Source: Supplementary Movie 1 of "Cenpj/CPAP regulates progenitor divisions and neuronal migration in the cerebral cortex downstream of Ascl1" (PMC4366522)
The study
The authors lower Cenpj with short-hairpin RNA (shRNA) delivered by electroporation into embryonic day 14.5 mouse cortex, and examine dividing progenitors and young neurons in tissue and in culture, including their centrosomes and microtubules.

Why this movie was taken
It is the control of a live-imaging pair on microtubule dynamics; the other movie shows a neuron with Cenpj shRNA. A cultured cortical neuron, two days in vitro, carries control shRNA together with EB1-GFP (green). EB1 is a protein that binds the growing ends of microtubules, where it can appear as small moving spots or streaks called comets; unbound EB1-GFP also gives diffuse signal in the cell. Single panel, one colour, 120 frames, 144 by 100 pixels. No clock or scale bar is visible in the frames supplied; frame interval and scale are not given in the text available. The control identity rests on the caption and file order, as the frames supplied carry no label.

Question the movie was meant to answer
In a control neuron, how many EB1-GFP comets are there and how fast do they move, as a reference for comparison with a Cenpj shRNA neuron?

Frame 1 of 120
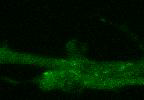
This young cortical neuron is probably still building and sorting the microtubules that will support its axon and dendrites, as is usual at two days in culture. Microtubules grow by adding GTP-tubulin at their plus ends. EB1 recognises the nucleotide state of the newest lattice and lets go as the lattice matures, so each growing end carries a short comet that vanishes when growth stops. From other work, Cenpj (CPAP) binds tubulin and controls the growth of centriolar microtubules. The experiment asks whether it also affects microtubule growth in neurons, and this cell, with Cenpj presumably intact, sets the normal comet number and speed.

EB1-GFP now fills a broad cell region and a process tapering away from it, a largely diffuse signal that fits a sizeable unbound pool. A small side protrusion and a faint, thin process nearby also carry some label; whether all of these belong to one neuron is unclear. Small bright puncta and short streaks within the broad region may be growing plus ends. The brightest spot, at the blunt edge of the labelled region, could be clustered plus ends, a centrosome or an EB1-GFP aggregate. A single frame cannot separate these, or compression grain, from comets; directed movement will be the test.

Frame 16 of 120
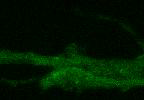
The neuron is reshaping its edges while its microtubules grow. The labelled region's blunt end loses its upper corner and becomes a sloping shoulder, while the side protrusion goes from a broad, two-lobed knob to a smaller, narrower peak. Young neurons commonly remodel their edges through actin turnover and myosin contraction, so this is probably that, although a change in focus could also dim the knob.

The bright spot at the blunt end stays almost in place through frame 10, dimming and recovering on the way, then fades as that corner recedes. A single growing plus end would be expected to travel, so this looks more like a local EB1-GFP accumulation that varies in strength. By frame 16 the signal forms an arch over a dimmer centre, possibly cytoplasm around a nucleus.

Two spots do travel like comets. One moves outward along the thin, separate process through frames 3 to 8, and another leaves the main region at frame 9 and runs into the shaft's upper margin by 15. Each covers about a quarter to a third of the shaft's width per frame, as expected of plus ends adding tubulin. Many other puncta are too crowded or brief to follow, so the total number remains unresolved.

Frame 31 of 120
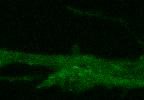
The neuron keeps remodelling its edge: the blunt shoulder's lower corner draws out into a pointed spike by frame 26, shortens at 29 and is pointed again at 31, while the side protrusion thins and dims. This is probably actin-driven probing and withdrawal, though focus could contribute. EB1-GFP brightens again near that shoulder from frame 20, and its leading spot advances from 22 to 25 toward the base of the forming spike, then dims by 26. This directed travel fits plus ends growing outward to the edge better than thicker cytoplasm does, although whether they help form the spike is a guess. The arch noted earlier fills in, weakening the idea of cytoplasm around a nucleus.

The thin, separate process has its labelled tip farther out by frame 31, so it may be extending. A spot lies nearer that tip in every frame from 22 to 26, moving about a quarter of the shaft's width per frame. This unbroken path is good evidence for a plus end growing outward in the process. In the crowded main region, comets still cannot be counted.

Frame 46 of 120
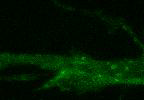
The neuron is growing microtubules into its thin processes, and here comets can be followed. In the thin, separate process, EB1-GFP brightens in the proximal stretch around frame 39, and a leading spot lies farther out through frames 39 to 46 at about a fifth to a quarter of the shaft's width per frame. This is probably one plus end growing outward. Midway along the same process, the labelled outline widens from about frame 40 and bulges toward the main region by 44 to 46, which suggests a local expansion of cytoplasm, perhaps actin-driven. The labelled tip also reaches farther out, supporting extension, though better focus could contribute.

The spike at the shoulder persists and sharpens by 46. Bright EB1-GFP appears at its base at 41 and remains there, while a separate spot inside the spike moves toward its tip from 42 to 44. Plus ends are probably entering the spike, which could help stabilise it. The side protrusion nearly vanishes.

In the main region, a comet along the lower margin advances toward the shoulder from 40 to 44 at a similar pace. Other puncta are still too crowded for a total count.

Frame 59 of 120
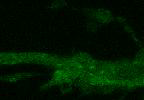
The neuron's thin, separate process shifts its expansion outward. The bulge that had formed midway spreads along the process by frame 50, gathers into a rounded EB1-GFP swelling farther out by 53, and leaves a narrowing stretch behind it. The label beyond it fades, leaving a separate distal patch. This order fits a growth-cone-like expansion travelling along the process better than a fixed varicosity. In other young neurons, actin waves move toward neurite tips and widen the shaft as they pass [PMC4805541], but actin is not labelled here and focus may contribute. The earlier reading of extension is now doubtful, because the label reaches the edge of the field and its true tip may lie outside.

Nearer the base, a punctum lies farther out at 57, 58 and 59, again consistent with an outward-growing plus end. In another thin process, beside the shaft, a clear comet appears at 55 and advances steadily toward the shoulder through 59, at about a quarter of the shaft's width per frame. In the main region, a comet follows the lower margin from 54 to 59 in the opposite direction, toward the shaft, at a similar pace. More puncta there defeat a total count.

The shoulder spike shortens and blunts by 59, so the suggested plus-end entry did not stabilise it lastingly. A low bump returns at the side protrusion's site.

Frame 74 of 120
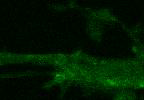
The neuron is extending microtubules, and this interval gives many clear comets. In the thin process beside the tapering shaft, the EB1-GFP spot already travelling at 59 advances toward the shoulder through 69, in nearly even steps of about a quarter of the shaft's width per frame. Such steady travel fits a plus end adding tubulin, not drifting cytoplasm. Along the shaft's upper margin, more than one streak runs away from the main region; the easiest to follow, from 63 to 69, is somewhat faster, at over a third of that width per frame. The shaft and the thin process thus carry comets in opposite directions, but whether that means mixed polarity in one neuron depends on which cell owns the thin process.

In the main region, a comet crosses into the shoulder from 67 to 73 and then stays bright near its edge, so the accumulation there is fed at least partly by arriving plus ends. A second follows the lower margin in the same direction from 72 to 74. Others remain too crowded for a total count.

In the other thin process, the swelling sends a side branch toward the main region, pointed by 67–71 and broader at 74. This favours a growth-cone-like expansion over a simple varicosity. A lobe also brightens below the lower margin, by protrusion or refocusing.

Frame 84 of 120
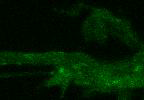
The neuron continues to extend microtubules, and EB1-GFP comets can now be followed tentatively inside the main region near the shoulder. One bright spot moves toward the shoulder's edge at 81, 82 and 84, and a second trails it from 81 to 82 at a similar pace. Along the shaft's lower margin, a streak lies farther outward at 79, 81, 82 and 84. All three advance about two to three image pixels per frame, close to the earlier comets, as expected if plus ends elongate at similar rates. Elsewhere puncta remain too crowded for a total count.

The shoulder keeps a pointed, downward spike beside its older one, while the side protrusion flattens by 79. In the other thin process, the swelling broadens and absorbs its side branch, then by 84 the stretch toward the base widens too. This looks like a thin sheet spreading, probably actin-driven, and further weakens the varicosity reading, though refocusing could add to it.

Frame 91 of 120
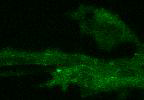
The neuron keeps growing microtubules through its main region, and the EB1-GFP comets there share a heading, toward the shaft and shoulder. Along the margin facing the other process, a spot advances in every frame from 87 to 91, by about a fifth of the shaft's width per frame. Deeper in, one patch moves the same way from 84 to 86 at about a quarter of that width, while another along the lower margin creeps more slowly. In the shaft, a comet follows the lower margin outward from 88 to 91. This shows that most visible plus ends here point outward, though crowding still prevents a full count.

The shoulder spot that travelled to the edge by 84 now barely moves through 91, though its brightness rises and falls. EB1 usually leaves a stalled end, so successive arrivals or a local accumulation fit better than one plus end held there.

The shoulder's downward spike shortens by 91 while its older one thins. The other process's swelling fills in and spreads toward the main region, supporting the sheet-like interpretation.

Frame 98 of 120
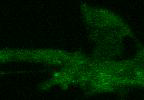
The neuron's neighbouring process is spreading a thin sheet toward the main region, and from about frame 95 their EB1-GFP signals meet along a broad front, enclosing a small unlabelled gap near the process's base. Meanwhile the sheet's ragged outer corner withdraws its side extension and becomes pointed. This is probably actin-driven advance on one side and retraction on the other. Meeting signals could mean contact or overlap, but do not show fusion.

Microtubules continue to grow. In the main region, a spot advances toward the shoulder from 91 through 93, at about a third of the shaft's width per frame, and another moves outward in the shaft until about 95 at a similar pace. They share the outward heading seen before.

At the shoulder, a second bright spot appears deeper at 92 and the signal shifts edgeward by 93. It then flickers, dim at 94 and 96 but compact and bright at 95 and again at 97 and 98, always near the same edge. This supports repeated arrivals of plus ends over a stable aggregate. The older spike thickens by 98, but overall comet counting remains unreliable.

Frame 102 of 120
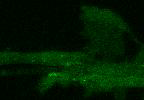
The neuron's shoulder is being remodelled while EB1-GFP gathers and disperses at its edge. The shoulder's compact spot spreads into a patch by 99, dims at 101 and concentrates again at the edge by 102, again favouring repeated plus-end arrivals, although thicker cytoplasm at the moving edge could add to it. The shorter downward spike is nearly absorbed by 101, while the older one thickens and swings downward, probably through actin.

In the notch between shaft and shoulder, spots on the shaft's lower margin lie slightly nearer the main region from 99 to 101, the last one bright, and the signal dims at nearly the same place by 102. This could be a short-lived plus end growing inward. But the spot at 98 had not moved for several frames, so the later ones may be different ends lighting up in turn. With comets elsewhere in the shaft running outward, this alone is weak evidence for mixed polarity.

In the neighbouring sheet, the gap lengthens along the process, leaving its outer wall a thin strand. The front where the sheet meets the main region stays about as broad and as bright, so there is no sign yet that they are separating.

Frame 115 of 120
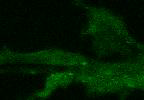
The neuron keeps growing microtubules, and one comet can now be followed unusually far. An EB1-GFP spot on the margin facing the neighbouring sheet lies nearer the shaft in every frame from 106 to 115, covering nearly two shaft widths at about a fifth of a width per frame. That sustained outward travel fits a plus end growing from the main region into the shaft. Spots also move outward along the sheet's thin outer strand from 109 to 113 at a similar pace, so the strand probably contains microtubules. In the thin process beside the shaft, another comet heads toward the shoulder from 110 to 115, the same direction as the one there earlier, so plus ends in that process probably share one orientation, opposite to the shaft's.

The sheet withdraws from the main region: their junction narrows to a point by 111–113 and is almost gone by 115. This argues for earlier transient contact or overlap rather than fusion. A fine extension meanwhile grows from its far corner.

At the shoulder, the older spike shortens at 106, then lengthens and thickens into an arm by 115. A spot advances along the shoulder toward the arm from 109 to 113, while EB1-GFP stays bright at the arm's bend from 110, so plus ends are probably entering, although actin probably drives the protrusion. A total comet count remains unreliable.

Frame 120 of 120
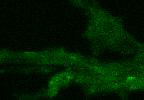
The neuron ends the movie still growing microtubules into its shaft. The comet followed to the shaft's base at 115 continues outward along the shaft through 120, moving about a fifth of the shaft's width per frame away from the main region. That long, steady path strengthens the outward plus-end reading. Ahead of it, a streak on the upper margin also shifts outward from 118 to 120, somewhat faster. Deep in the main region another comet follows the same heading through 120, while the one in the thin process beside the shaft keeps going the opposite way, toward the shoulder. An EB1-GFP spot approaches the shoulder's neck from 116 to 118, but the spot inside the shoulder at 119 lies too far ahead to assume continuity.

The shoulder's arm withdraws its outer end and bends downward, so any plus-end entry did not stabilise it lastingly. The sheet's corner curls into a hook around a dim gap by 117, then fills in, probably through actin-driven ruffling or refocusing.

Most trackable comets thus cover a fifth to a third of the shaft's width per frame. Crowding prevents a total count, missing scale and timing prevent true speeds, and any Cenpj effect requires the knockdown movie.

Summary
The neuron keeps adding tubulin to microtubule plus ends, which EB1-GFP marks as comets over a diffuse unbound pool, while its edges are reshaped, probably by actin. Comets can be followed from the start: outward in the neighbouring thin process (frames 3–8, 22–26, 39–46) and from the main region into the shaft (9–15). They are clearest from 54 onward, and the longest track runs from the main region into the shaft at 106–120. In the main region and shaft, comets overwhelmingly head the same way, outward along the shaft or into the shoulder. In the separate thin process beside the shaft they run the opposite way, toward the shoulder (55–69, 110–120).

Meanwhile the shoulder rounds off, sends out a spike by 26, and remodels it into an arm by 115 that bends by 120. The neighbouring process bulges from about 40, and its swelling shifts outward by 53. It spreads into a sheet by 84, meets the main region's signal from about 95 and has nearly separated by 115. Plus ends probably enter the shoulder's protrusions, but none is lastingly stabilised.

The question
This movie answers partly. At least about twenty comet tracks can be followed for six frames or more, with perhaps a couple due to chance. That is a minimum, because crowding in the main region, diffuse EB1-GFP and compression hide others, so no total can be given. Most followed comets advance a fifth to a third of the shaft's width per frame, and a few in the shaft go faster. Choosing the trackable spots favours isolated, slower ones. Without frame interval or scale this cannot become micrometres per minute. It could serve as a relative reference only if the knockdown movie shares the same interval and magnification; this movie alone shows no Cenpj effect.

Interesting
1. Growing plus ends are strongly aligned: outward through the main region and shaft all movie long, and oppositely in the thin process beside it. Young neurites often hold microtubules of both orientations, yet before an axon forms one or two can be almost uniformly plus-end-out [PMC12718633]. This shaft could be such a neurite or the axon. Confidence is high for the dominant direction, low for identity: brief inward candidates (99–101) cannot be excluded, and comets show only growing ends. Test: follow comets in the whole cell with axon and dendrite markers.

2. The neighbouring process's expansion shifts outward, becomes a sheet, meets the main region and withdraws. This could be an actin wave or growth-cone-like exploration with transient contact. The shape change is clear; true contact and cell ownership are uncertain. Test: membrane and actin labels in three dimensions, labelling neighbouring cells differently.

3. EB1-GFP repeatedly concentrates at the shoulder (1–10, 20–25, 67–104), beside changing spikes. Comets can be seen travelling there at 22–25, 67–73 and 79–84, after which the later two leave a lingering spot. Arriving plus ends therefore contribute; their capture at the edge is a guess, and thicker cytoplasm may add. Test: image EB1 with a volume marker, actin and a centrosome marker, and briefly add low-dose nocodazole to see whether the accumulation and spikes change.

